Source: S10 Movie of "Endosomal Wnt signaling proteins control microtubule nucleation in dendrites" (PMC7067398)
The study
The authors work on sensory dendritic arborization neurons, mainly the class I cell ddaE, in the body wall of living, whole-mounted third-instar Drosophila larvae. They ask how microtubule nucleation is organised in dendrites away from the centrosome, and test whether Wnt signalling proteins, including the scaffold Axin, have a part in it.

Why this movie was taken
It is one of a set in which a tagged Wnt signalling or endosome protein is filmed together with a marker of growing microtubules. The neuron expresses UAS-EB1-GFP (green; EB1 binds growing microtubule plus ends, which appear as moving comets) and UAS-Axin-RFP (red; tagged Axin). No injury or drug treatment is mentioned. Single merged panel, confocal (Zeiss LSM800), one frame per second; the printed clock runs from 0 to 201 s. The methods say such movies were scored at dendrite branch points. No scale is given. The authors added red and white arrows as pointers in some frames.

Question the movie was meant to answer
Where and when do EB1 comets appear in this stretch of dendrite, how do they move, and what, if any, is their spatial relation to the Axin-RFP signal?

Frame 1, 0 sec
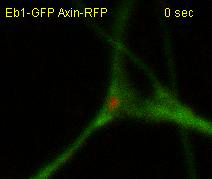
This is a dendrite branch point of a living larval sensory neuron, probably ddaE, where three arms meet at a broad, triangular junction. Dendrites need microtubules for transport and support, yet these lie far from the cell body, and in mature fly neurons the centrosome is not the main nucleation site. Earlier work found the nucleator γ-tubulin concentrated at dendrite branch points, and found that most microtubules in these dendrites point their plus ends toward the cell body. EB1-GFP binds growing plus ends, so a comet that first appears at a fixed spot could mark a new microtubule, although regrowth of an existing one would look the same. Axin-RFP reports where this Wnt scaffold gathers, and the test is whether comets start beside it.

At time zero, Axin is concentrated in a single compact punctum at the junction, on the side where the lower and upper arms meet, with no comparable cluster along the arms in view. EB1-GFP is mostly spread through the cytoplasm. It is brighter in the lower arm just beside the punctum, which could be a comet or simply thicker, better-focused dendrite; only movement will tell. The cell body's direction is not evident, so polarity cannot be assigned yet. The fainter, thin processes nearby may be finer branches or neighbouring neurites.

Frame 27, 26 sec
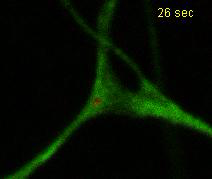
A microtubule is growing out of the branch point into the lower arm, which settles the earlier ambiguity: the bright patch beside Axin was an EB1 comet. Its tip roughly doubles its distance from Axin between 0 and 4 s, then stalls and fades by about 6 s. A broader brightening farther down this arm at 6–9 s edges toward the junction, so it is not the same tip still advancing. A spot reappears at 12 s about where the first faded, and a clear comet runs outward from 18 to 26 s. It could be the same microtubule resuming growth or a new one; defocus at 13–17 s hides the change.

Meanwhile another tip probably grows into the right-hand arm along the junction's edge: it is first distinct at 2 s, well away from Axin, and advances more slowly until 12 s.

Axin stays as one punctum. Growth near it fits local nucleation, but the first comet was already under way at time zero, and the later one is never seen beside it. Comets leave into two arms that cannot both lead to the cell body, so polarity stays open.

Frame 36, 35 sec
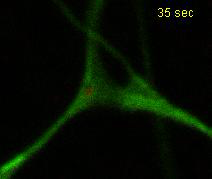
Two microtubules now grow in opposite directions in the lower arm. The comet followed since 18 s keeps moving away from the branch point: its EB1-marked tip is farther out at 28 s and still visible, though blurred, at 30 s, having gained about a quarter more distance from Axin since 26 s. The tissue shifts meanwhile, but the widening gap shows polymerisation and not drift. This tip is then lost.

The bright, elongated spot that takes over from 31 s is another tip coming the other way. It first lies farther out, at the edge of view, and is steadily nearer to Axin through 33 and 35 s. The arm therefore appears to hold microtubules of both polarities, and the comet at 34–35 s is growth toward the junction.

Axin stays at the same corner of the junction, fading at 29–30 s only as focus is lost and then returning. It does not travel with either tip, as expected of a locally anchored scaffold. No fresh comet leaves the punctum, so any starts here are intermittent, and an Axin-linked origin remains unproven.

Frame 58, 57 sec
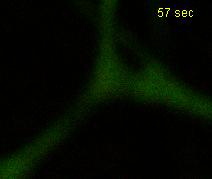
The microtubule that entered the lower arm from farther out keeps growing toward the branch point, opposite to the earlier comets. Its EB1-marked tip, far down this arm at 35 s, lies closer to the junction at 39 s and closer again at 42 s, while the Axin punctum stays in place, so tissue drift cannot explain the approach. The advance slows to little or nothing from about 41 s, and by 46 s the comet is too faint to follow. It was therefore probably pausing or stopping before the junction, though the defocus at 43–44 s hides the end.

Together with the outward tracks, this suggests that the arm holds microtubules of both polarities, perhaps with one minority population made locally, so the direction of the cell body cannot be read from it. This comet clearly did not start beside Axin. EB1 is slightly bright in the upper arm next to the punctum, but does not travel convincingly. Axin remains a single anchored punctum through 56 s; its loss at 57 s reflects defocus, not dispersal.

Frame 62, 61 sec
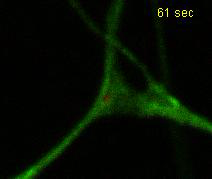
A microtubule is probably growing along the right-hand arm, on the far side of the junction from Axin. Once focus returns at 59 s, a compact EB1 spot appears at 60 s where the thin process meets this arm, and by 61 s it is brighter, longer and slightly farther from the Axin punctum. Such a sharp onset after the refocusing could mark nucleation, but also regrowth, or a tip rising into the focal plane; two seconds cannot separate these. No distinct Axin punctum sits beside it, so the main Axin site is unlikely to be its immediate origin. The thin process may be a side branch joining here, or may only cross.

Axin reappears as one punctum at its usual corner, confirming that its loss at 57 s was defocus. Far down the lower arm, another bright EB1 spot has barely moved toward the junction, so it is only a candidate for a second incoming microtubule.

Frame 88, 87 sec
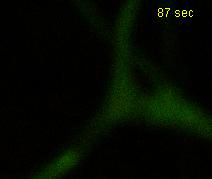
The microtubule seen starting at 60 s grows well out along the right-hand arm, so that spot was a true comet. Its EB1-marked tip moves steadily farther from Axin from 61 to 68 s, about half as far again, until it nears the edge of view. It began on the far side of the junction from Axin, so growth can start, or restart, here away from the main Axin site.

EB1 then gathers again on this side. A compact spot sits at the junction's inner edge at 71–72 s, lengthens toward the right-hand arm at 76–77 s, and is a streak on that arm's upper edge by 80 s, probably another microtubule growing outward. The small knob where the thin process meets the arm also brightens from 76 to 83 s, without a tip that can be followed.

In the lower arm, a microtubule grows toward the branch point: its tip enters view at about 80 s and is clearly nearer Axin by 83 and 87 s. Axin stays anchored at its usual corner whenever focus allows, with no comet leaving it.

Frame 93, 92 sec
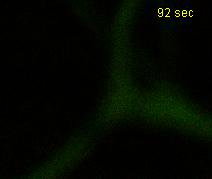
The microtubule in the lower arm keeps growing toward the branch point. Its EB1-marked tip edges closer to Axin from 87 to 89 s, and a much weaker signal at 90 and 92 s lies closer still, in line with the earlier pace. Defocus from 90 s spreads the signal, so a pause cannot be excluded, but nothing suggests that it stopped.

On the far side of the junction, the knob where the thin process meets the right-hand arm no longer outshines its surroundings by 88 s as it did at 83 s. Its brightness was therefore probably a passing concentration of EB1, such as a growing or paused tip, more than a fixed swelling, although focus is also softer now. The broad base of the arm keeps its diffuse cytoplasmic EB1-GFP.

Axin is again a single, faint punctum at its usual corner at 88 s, with no comet leaving it. Its later loss accompanies defocus of the whole dendrite, so it says nothing about release of the scaffold.

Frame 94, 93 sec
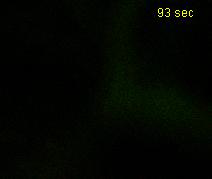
No microtubule growth can be read in this second, because the branch point has moved almost wholly out of the focal plane, probably as the living larva's body wall shifts. EB1-GFP drops along all three arms at once, too fast and too general for loss of EB1 from growing tips, which would remove comets but leave the cytoplasmic pool. The lower arm fades most, while the junction and the base of the right-hand arm keep a broad haze, so the arms probably lie at different depths or the tissue is tilting.

The incoming microtubule in the lower arm therefore cannot be followed, and its fate stays open. The lingering EB1 haze at the right-hand base fits the wide, cytoplasm-filled start of this arm, though depth alone could explain it. No Axin punctum is distinguishable, which says nothing about whether the scaffold remains anchored.

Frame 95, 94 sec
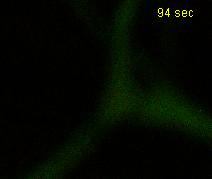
The dendrite is drifting back toward the focal plane, and no microtubule growth can be read yet. EB1-GFP returns along all three arms within one second, including the lower arm that had nearly vanished. Recovery this fast and general supports tissue movement as the cause of the loss at 93 s, since EB1 reloading onto growing tips would restore discrete comets rather than a diffuse cytoplasmic signal.

The right-hand arm is brightest, but its signal now continues outward beyond the base. The haze I linked to the wide start of this arm may therefore owe as much to its depth as to extra cytoplasm. The lower arm shows only a smooth band with no distinct tip, so the incoming microtubule's fate stays unknown.

A very faint Axin-RFP haze may lie at the junction, near the usual corner, but it is too blurred to confirm that the punctum is still anchored.

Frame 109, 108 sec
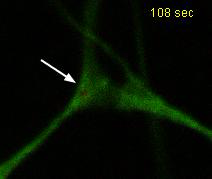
A microtubule grows up the lower arm, reaches Axin and continues across the junction. Its EB1-marked tip is in the arm at 97 s, just short of the punctum at 101 s, and beside it at 102–103 s on the inner side. It is probably the microtubule last seen at 89–92 s, since one steady pace links the two positions. The closing gap shows polymerisation, not tissue drift.

At 103–104 s the EB1 signal has moved past Axin into the junction, and at 106 s it lies at the far corner, beside the gap under the thin process, as far past Axin as this pace predicts. A fainter spot is still there at 108 s, so the tip has probably stopped. The defocused frames make the continuity likely, not certain. EB1 beside Axin can therefore mark passage as well as birth.

At 108 s a second, separate EB1 brightening appears on the outer edge just beyond Axin, toward the upper arm, where the authors' arrow points. It is a candidate new start, not yet a moving comet. Axin stays anchored.

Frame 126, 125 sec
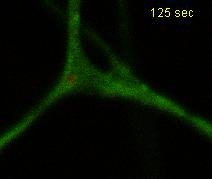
A microtubule grows from beside Axin into the upper arm, the best candidate in this movie for a start at the Axin site. Its EB1-marked tip, next to the punctum at 108 s, is a little farther along the outer edge at 109 s, compact and bright by 110 s, and well up the arm by 112 s. The widening gap shows polymerisation, and the authors' arrows follow this comet.

Extrapolating back puts the tip at Axin at about 107 s. By then the incoming comet already lay at the junction's far corner, and its fading spot is still visible there at 109 s, apart from this one. Simple passage of that microtubule is therefore unlikely. Nucleation fits well, though regrowth of an existing microtubule, or a second tip hidden by the defocus at 107 s, would look the same.

From about 113 s the tip slows to roughly a quarter of its earlier pace. It is fainter but still traceable near the crossing with the thin process at 118–123 s, and it remains bright at 124 s when that process blurs, so overlap alone does not explain it. Axin stays anchored.

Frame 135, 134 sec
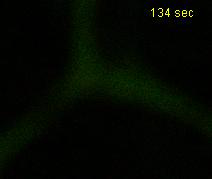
No microtubule visibly starts beside Axin during the focused stretch from 125 to 132 s, so growth from this site, if it occurs, is intermittent. The EB1-GFP around the punctum stays diffuse, with no tip separating from it into any arm, while Axin remains one compact punctum that moves with the junction as the tissue shifts.

Sharper focus at 128–130 s shows the thin process passing across the upper arm and meeting the right-hand arm at the small knob. It is therefore probably a side branch there, although contact alone could look similar. Where it crosses, overlap adds to the upper arm's brightness at 128 s, so the slow comet's tip can no longer be separated from the crossing.

An EB1 brightening farther up the upper arm, at the edge of view at 131–132 s, lies about where that comet would be if it kept its slow pace, so it may be the same tip still growing outward. By 134 s the whole junction has defocused, so the loss of Axin does not indicate dispersal.

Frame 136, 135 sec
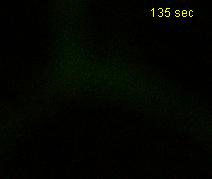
No microtubule growth can be read in this second, because the branch point sinks further out of focus, most likely as the living larva's body wall moves. The whole junction also shifts sideways as it dims, which points to tissue movement and not to focus drift alone. EB1-GFP falls in the upper and right-hand arms and in the junction together, including its diffuse cytoplasmic pool, so this is not microtubules halting and shedding EB1 from their tips.

The lower arm had already almost vanished by 134 s and changes little now, while a broad haze persists from the base of the upper arm across the junction to the base of the right-hand arm. The lower arm was also the weakest at 93 s, which supports the idea that the arms lie at different depths or that the tissue tilts in a similar way each time.

The possible tip in the upper arm at 131–132 s is lost, so its fate stays unknown. No Axin punctum can be distinguished, which leaves its anchoring untested here.

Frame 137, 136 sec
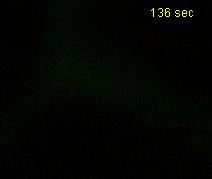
The branch point has moved still farther from the focal plane, so no microtubule growth can be read in this second. EB1-GFP dims again throughout the junction and its arms, down to a faint, wider haze. A loss this general, continuing the trend from 134 s, fits ongoing movement of the larva's body wall. Microtubules that stopped growing would lose their EB1 comets but leave the diffuse cytoplasmic pool.

The base of the right-hand arm, which held much of the remaining signal at 135 s, now fades markedly and stands out less from the rest of the junction. That brightness therefore probably came from out-of-focus cytoplasm rather than a growing tip. The lower arm is barely detectable, as before, so it adds little to the idea of tilt.

No Axin punctum can be distinguished, so whether Axin is still anchored, or any comet starts beside it, remains untested.

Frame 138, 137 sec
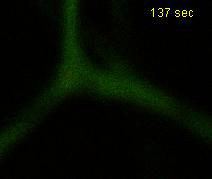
The branch point swings back toward the focal plane, and no microtubule growth can be read from this second. EB1-GFP returns in all three arms at once as a smooth cytoplasmic signal, which confirms that the losses at 134–136 s came from tissue movement and not from growing tips shedding EB1.

The upper arm is the narrowest and sharpest, so it probably lies closest to focus. The lower arm is weak just outside the junction but brighter farther out, so a simple tilt does not fully explain its repeated fading; it may also bend in depth. A blurred incoming comet could add to that outer brightness, but it has no distinct tip to follow.

A faint, diffuse Axin-RFP signal reappears at the junction's usual corner, between the upper and lower arms. This suggests that the scaffold stayed anchored through the defocus, though it is too blurred to resolve as one punctum. No comet is seen beside it.

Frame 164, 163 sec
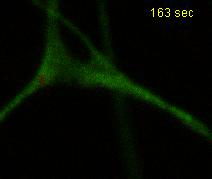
Another microtubule grows up the lower arm toward the branch point. Its EB1-marked tip is a bright streak far down the arm at 141 s, nearer at 146 s and nearer again at 150 s, roughly halving its distance from the Axin punctum, so this is polymerisation and not tissue drift. It may explain the outer brightness in this arm at 137 s. By 154 s the signal is too weak to follow, so arrival at Axin is not shown. This adds to the inward-growing microtubules, which now form the better-supported polarity in this arm.

Axin is a clear punctum again by 146 s and keeps its place at the junction as the tissue shifts, supporting anchoring through the defocus. EB1 brightens along the upper arm's edge beside it at 150 s, but fades by 154 s without a trackable tip, so this is only a candidate start.

In the outer right-hand arm, an EB1-rich patch barely moves relative to Axin from 150 to 163 s, unlike the lower-arm comet; a fixed swelling, a paused tip or successive comets could explain it.

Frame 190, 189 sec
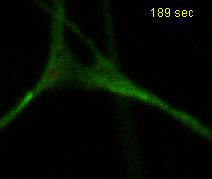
A microtubule grows along the outer edge of the junction into the upper arm, the second comet to take this route. Its EB1-marked tip is absent at 172 s, compact at 173 s a little way beyond Axin, and steadily farther away at 175, 177 and 181 s. It then slows and reaches the crossing with the thin process by about 187 s. Only a faint streak lies between it and Axin at 170–171 s, so a start at the punctum is possible but was not seen; regrowth farther along the edge fits as well.

In the lower arm another microtubule grows toward the branch point, its tip clear from 181 s and about half as far from Axin by 189 s. In the right-hand arm, EB1 is bright at the base from 177 to 185 s, where a separate neurite crosses and adds overlap, but a tip then moves outward from there at 186–189 s. The EB1-rich patch farther out in that arm stays nearly in place.

Axin remains one punctum, anchored as these tips move. Its slightly deeper position in the junction at 189 s probably reflects tissue tilt.

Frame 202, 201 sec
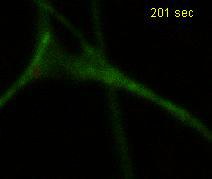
The microtubule in the lower arm grows right past Axin and into the upper arm, the clearest passage through the branch point. Its EB1-marked tip closes on the Axin punctum from 189 to 191 s, lies beside it at 193 s, and is beyond it at 195 and 197 s. After defocus at 198–199 s, a fainter tip, almost certainly the same one, lies farther up the upper arm at 201 s, having slowed to about half its pace, as the two earlier comets on this edge also did.

This comet neither started nor stopped at Axin, so a tip leaving the punctum can be an older microtubule passing by. In the right-hand arm the other tip continues outward until about 191 s. In related work, tips entering a branch point are steered so that they do not turn away from the cell body (PMC5940173), which would favour the upper arm as the cell-body side. Outward growth in the right-hand arm would then be a minority polarity, but this view cannot decide it.

Axin stays behind as one punctum near the junction's outer edge, and no separate comet starts beside it.

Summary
Dendrites keep a microtubule supply far from the cell body, by local nucleation and by growth along existing arrays. EB1-GFP reports growing plus ends, and Axin-RFP reports where tagged Axin gathers. At this branch point, Axin formed one punctum at the corner between the lower and upper arms. It was recognisable from 0 to 201 s whenever focus allowed, and it stayed behind as comets moved, as expected of an anchored scaffold.

Early comets grew outward along the lower arm (0–5 s and 18–30 s). From 31 s, microtubules repeatedly grew up this arm toward the junction (31–45, 80–103, 139–155 and 181–193 s). Three comets ran from the Axin corner along the outer edge into the upper arm (108–124, 173–187 and 193–201 s), the last being an incoming one that passed Axin. Others grew outward in the right-hand arm (clearly at 60–68 and 186–191 s, probably at 2–12 and 71–80 s). Movement of the living larva repeatedly took the dendrite out of focus, hiding several origins and endpoints.

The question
The movie answers this partly. Comets run in all three arms, and many pass close to a stationary Axin punctum. The best start beside Axin is the comet first seen at 108 s, which the authors' arrows follow. An incoming comet had reached Axin at 102–103 s, but it continued to the junction's far corner, where its spot was still visible at 108–109 s while the new tip left Axin. Two separate tips make simple passage unlikely, although defocus at 107 s leaves regrowth or a hidden second tip possible. Other growth was not tied to Axin: the 60–68 s comet appeared on the opposite side of the junction, the 173 s comet was first seen a little beyond Axin, and the 181–201 s comet passed it. One well-supported start near Axin is therefore shown, but not nucleation itself or a causal role. Later work by the same line of research treats Axin puncta at branch points as sites of new microtubule initiation, and finds that most new plus ends in the main ddaE dendrite start at branch points (PMC11703082). One branch point without a γ-tubulin marker or Axin loss cannot settle it.

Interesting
1. The lower arm held tips growing both ways, and tips left the junction into both the upper and right-hand arms, which cannot both lead to the cell body. Some local starts may therefore produce a minority of the less usual polarity. I have moderate to high confidence in the directions, low confidence in where the cell body lies. A movie that includes the cell body would test this.

2. Three comets followed the same outer edge beside Axin into the upper arm, and all slowed after leaving the junction. Existing microtubules may guide tips along a preferred track, so proximity to Axin could partly reflect shared geometry; a change in depth could contribute to the slowing. Mapping many comets against labelled microtubules, and against randomised Axin positions, would test this.

3. Axin occupied one corner rather than the whole junction, which could reflect anchoring on an endosome. Axin also helps place Apc2, part of the machinery that steers growing tips at branch points (PMC5940173), so this site might guide passing tips as well as start new ones. The stable position is clear, but its cause is unknown and overexpression could contribute. Endogenously tagged Axin imaged with endosome and Apc2 markers would test this.

